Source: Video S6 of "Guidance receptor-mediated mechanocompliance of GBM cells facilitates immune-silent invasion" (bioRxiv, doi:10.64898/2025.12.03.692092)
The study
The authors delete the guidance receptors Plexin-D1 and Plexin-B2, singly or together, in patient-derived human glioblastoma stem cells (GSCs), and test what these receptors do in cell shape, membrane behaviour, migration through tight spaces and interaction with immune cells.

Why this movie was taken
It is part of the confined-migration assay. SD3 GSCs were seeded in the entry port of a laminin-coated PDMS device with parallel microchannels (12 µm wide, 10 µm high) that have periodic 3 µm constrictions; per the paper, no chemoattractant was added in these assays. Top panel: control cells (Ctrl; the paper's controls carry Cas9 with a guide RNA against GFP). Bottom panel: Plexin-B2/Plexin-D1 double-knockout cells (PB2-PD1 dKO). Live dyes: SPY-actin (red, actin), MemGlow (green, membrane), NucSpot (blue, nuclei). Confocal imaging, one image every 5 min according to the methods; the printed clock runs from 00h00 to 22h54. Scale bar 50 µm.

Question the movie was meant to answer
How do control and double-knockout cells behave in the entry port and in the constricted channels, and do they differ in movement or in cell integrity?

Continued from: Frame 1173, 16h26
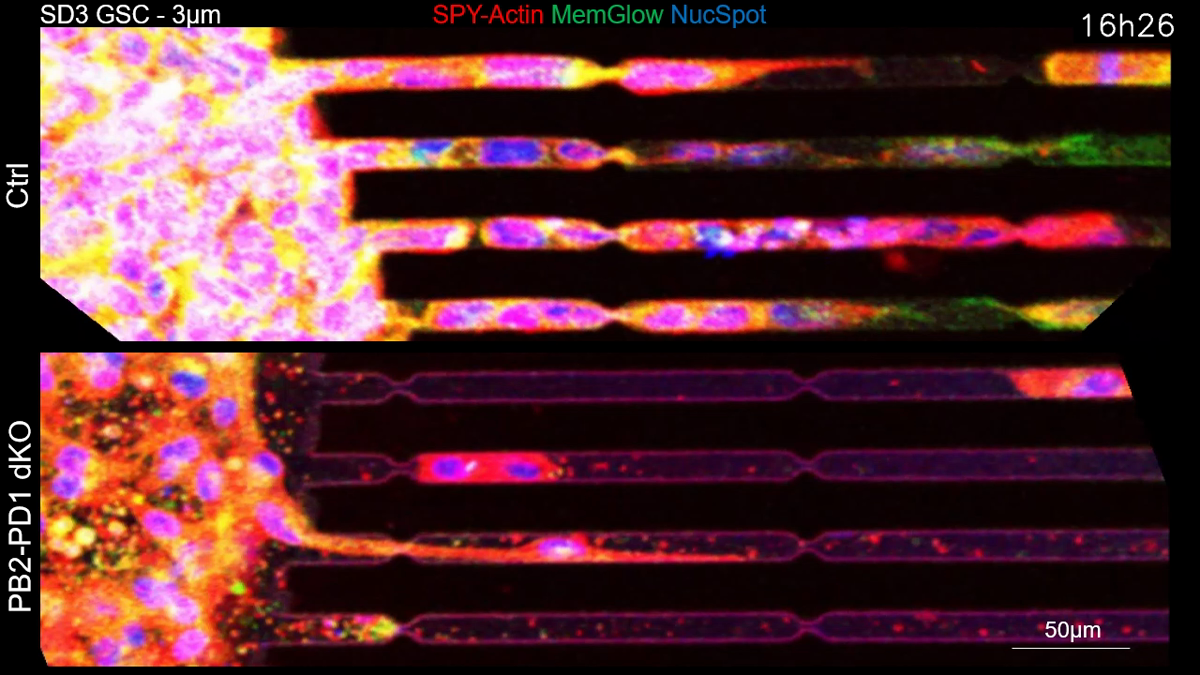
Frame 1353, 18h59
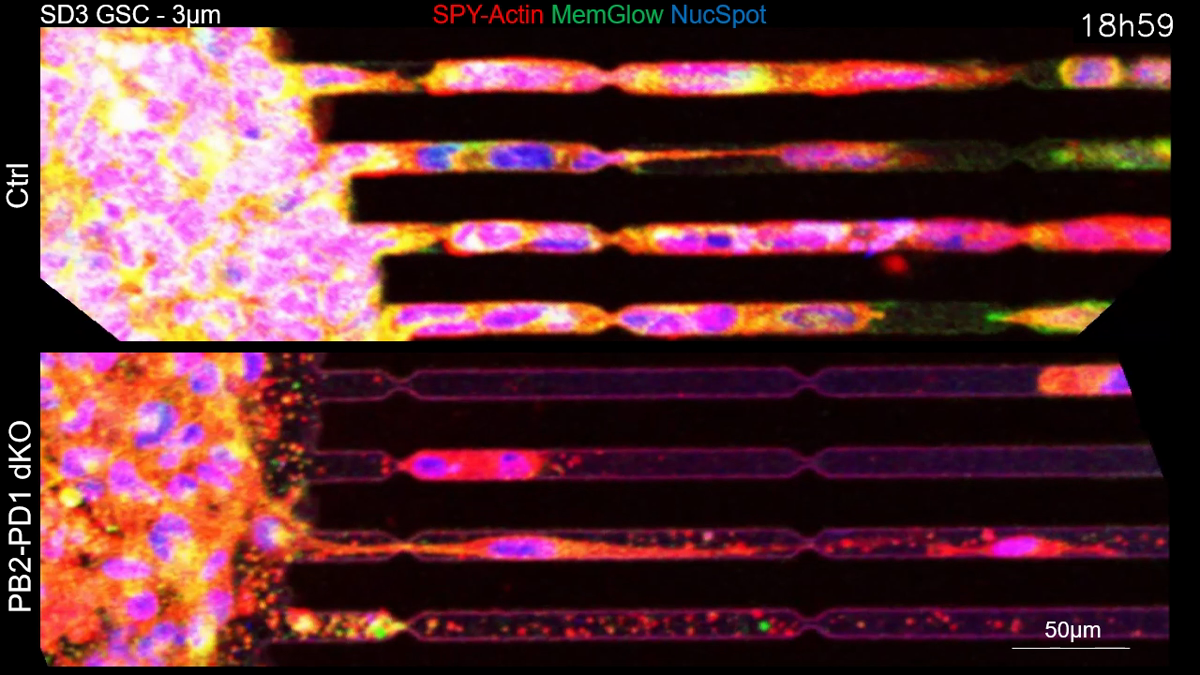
The double-knockout cells now show complete passage. The spindle cell's nucleus advances to the second constriction, lies within it at 18h08, and is about 65 µm beyond by 18h34, roughly 200 µm over the interval. A second nucleus enters by about 16h50, waits at the first constriction and squeezes through at almost the same moment, 18h04–18h09, trailing a long rear to the mouth. The first cell may have eased its path, or overlapping processes may link them, but a gap later opens between them, so continuous pulling is not required. Neither visibly ruptures. The two-nucleus cell remains nearly stationary. Port gaps largely close, yet particles collect along the retracted margin.

Control cells also get through. In the second channel two nuclei cross the second gap in turn, around 17h20 and 17h55, and the last rear clears by about 18h50. The third-channel leader, already past its gap, breaks contact with its follower by 17h08, then backs up and rejoins it by 17h38. The top-channel plate persists until 17h59, splits at 18h04, and a furrow pinches between the two nuclei by 18h14, confirming division. That metaphase lasts about 1 h 45 min. In other cells confinement delays chromosome capture and prolongs mitosis (PMC7423972), a plausible cause here, but no unconfined division is measured for comparison.

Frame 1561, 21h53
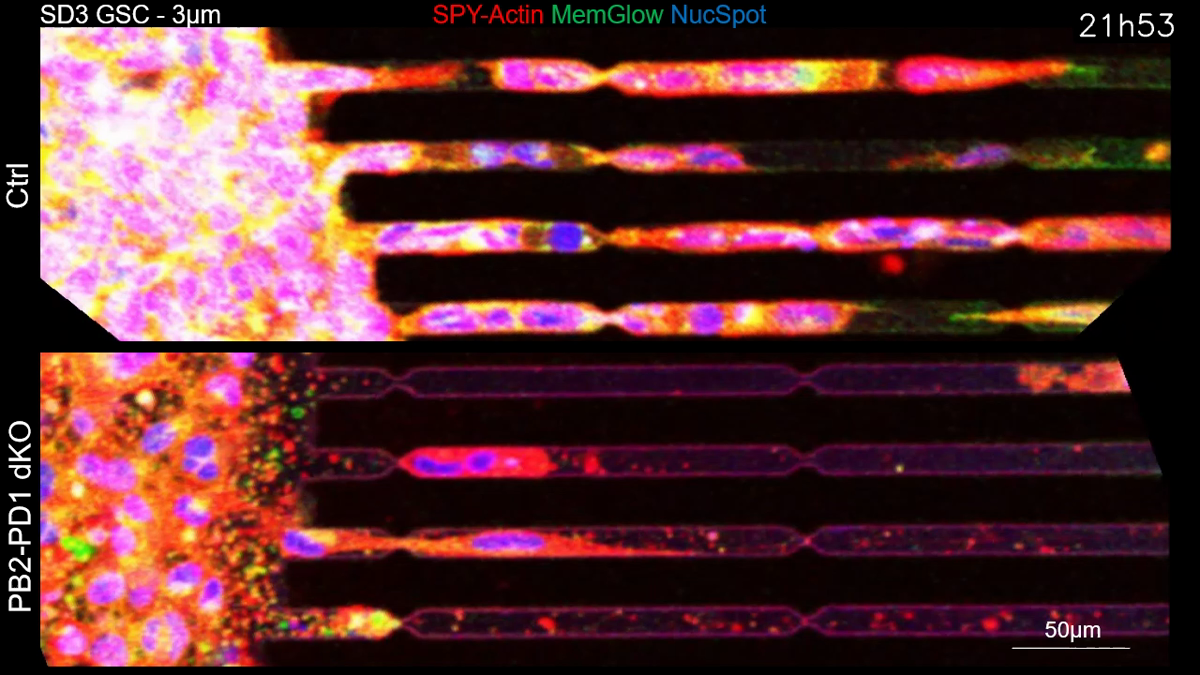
The double-knockout cells can traverse gaps, but their surfaces break up in places. The cell at the far end of the top channel keeps a smooth, blunt actin cortex until about 20h35, then its visible end becomes ragged, partly separate lobes by 20h57. This could be blebbing, a detaching rear, shedding or death; its nucleus is mostly out of view. In the second channel the two-nucleus cell stays intact, but an actin-rich piece separates just ahead of its front by 21h43, a likely local source of channel particles. In the third channel, the first passer backs about 25 µm by 19h15, then advances and leaves view by about 20h45. Its follower gains roughly 25 µm, its tip touching the second constriction around 20h26, then tip and nucleus draw back as far, so traction remains reversible. A third nucleus settles in the mouth. The port stays nearly covered, with small particle-filled pockets, while its margin remains crowded with particles.

Control cells also detach from their files. A second-channel cell stretches its rear link thin and extends a membrane-rich front through the second gap, nucleus still behind. Behind the first gap in that channel, a metaphase plate held from about 20h20 to 21h18 splits by 21h23. The top-channel leader separates from its follower and sends its front through. A compact, straight-edged chromatin block in the third channel looks like another metaphase.

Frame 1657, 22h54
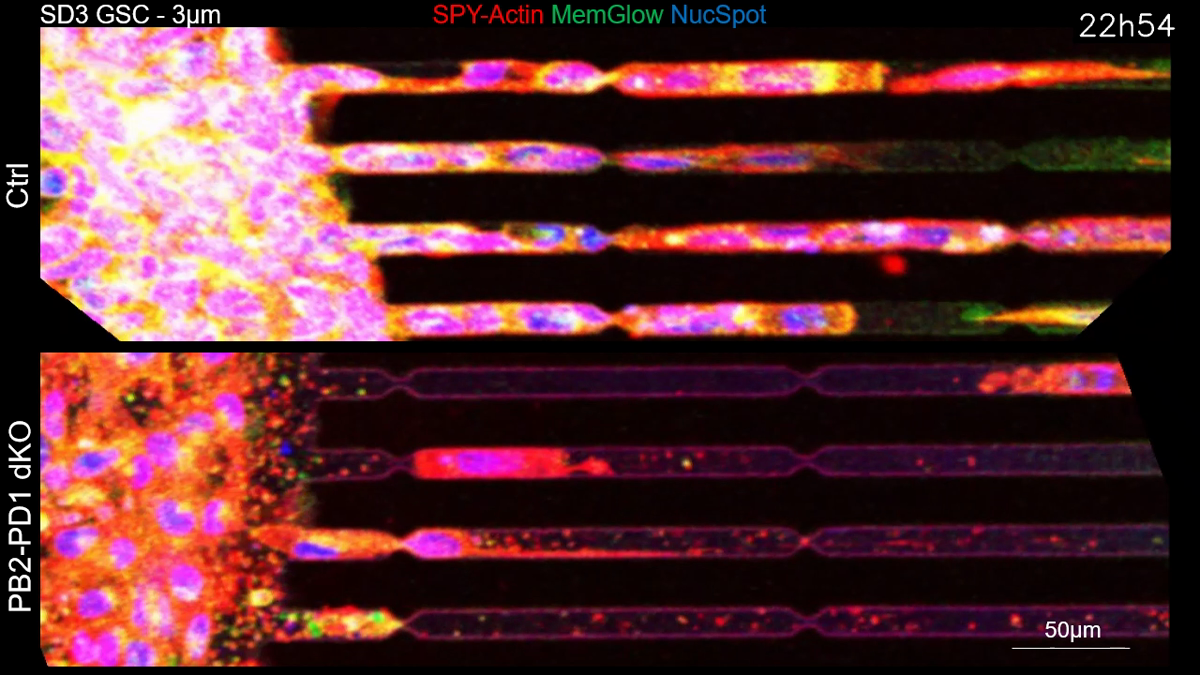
The double-knockout cell at the far end of the top channel is still holding together. Its nucleus comes into view as it moves portward, and its lobes fuse into a broader, irregular end around 22h31, then bead again by 22h54, while NucSpot resolves into two bodies. Unstable blebbing, where membrane lifts off a weak cortex and is re-covered by actin, would fit the surface; division, a lobed nucleus or early fragmentation could explain the two bodies. In the second channel the two-nucleus cell extends back to the piece ahead of it by 22h43, so that piece may not have been lost for good. In the third channel the follower's nucleus slides back about 35 µm toward the first gap while its thin process stays ahead, so anchorage outlasts the pull on the nucleus.

A control cell completes the second-channel gap: its nucleus reaches it by 22h03, is beyond it by about 22h12 and later leaves view. The compact third-channel chromatin separates into two masses by 22h39, which supports division rather than death. The top-channel leader extends its front far past its gap, nucleus still behind.

By the end, both genotypes pass 3 µm gaps. Controls fill the channels in files, whereas the sparser knockouts enter singly amid debris; unequal starting density still limits that comparison.

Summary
Glioblastoma stem cells enter laminin-coated channels by extending an actin-rich front, anchoring it and then bringing the nucleus through each gap. The approach can take hours, but the nucleus often passes in minutes. Control cells start as a packed sheet and move in linked files (00h00–06h54). They probe and reverse, with the top file withdrawing by 10h13 and re-entering by 12h05. Control nuclei clear second gaps in the second channel (by 10h18, and 17h20–17h55), third (13h11–13h26) and top (by 14h52), and by 22h54 most control channels are well filled.

Double-knockout cells start sparser and enter singly. Two cross the second gap of the lowest channel early (00h42–00h52 and 02h47–03h08). Another sends a process through a first gap by 06h54, but its nucleus enters only around 14h44 and passes both gaps by 18h34. A follower clears the first gap at 18h04–18h09, then slides back by 22h54. The second-channel knockout cell segregates chromosomes at 03h18, apparently stays binucleate and probably engulfs a NucSpot-positive body. Knockout cells increasingly cover the port, while actin- and membrane-positive particles accumulate at its margin and in the channels.

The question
The movie answers this partly. Cells lacking both plexins can move, pass 3 µm gaps and survive passage at least while in view (00h52, 03h08, 18h34). Controls fill channels in files, whereas knockouts enter singly and rarely (06h54, 12h05, 22h54). Unequal starting density and health (00h00) prevent attributing that difference to plexin loss.

The clearer knockout feature is debris. In the lowest channel, empty of cells after about 04h25, actin-positive particles between the two gaps rise from one or two to about 13 by 12h and peak near 25 at 18h; those at the port margin rise about tenfold. A cell-free stretch of a control channel shows almost none through 12h, although dimmer staining there, and brightening dye generally, affect detection. This fits shedding, and one cell leaves a piece at its own front (21h43), but I saw no rupture during passage. Debris is not exclusive to knockouts: a round body lies in a control channel (by 02h23), and in the paper's Video S1 the control port later fills with round bodies and particles (12h36–18h13 there). One field per genotype, without single knockouts here, cannot establish a rate or assign receptor roles.

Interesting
1. *Front and nucleus separate in time.* The knockout process passes the first gap about nine hours before its nucleus. Plexin loss might weaken front-to-rear force coupling, or low crowding might remove pushing from behind. Other knockout cells pass quickly, so the delay is clear but not general. Density-matched cells with traction sensors, myosin reporters and plexin re-expression would test this.

2. *Both genotypes undergo mitosis in the channels, at different speeds.* Control plates last about 40 min (15h02–15h38), one hour (20h20–21h18) and 1 h 45 min (16h14–17h59); the knockout plate lasts about 40 min but no furrow closes. Limited rounding may delay chromosome capture, yet channel width alone cannot explain the spread. Whether plexin loss impairs cytokinesis cannot be judged from one cell. Histone, tubulin and membrane reporters across channel widths would test it.

3. *A knockout cell may clear debris and shed it.* Round actin-rich bodies lie behind it from the start; it pushes most of them back through the gap and takes in the NucSpot-positive one by about 05h12. From about 12h, particles are several times denser within 40 µm of its front than farther ahead, suggesting local shedding, although trapping of drifting debris is possible. Uptake is likely; the particles' origin is less certain. Mosaic membrane labels, a lysosomal reporter and faster imaging would distinguish these.

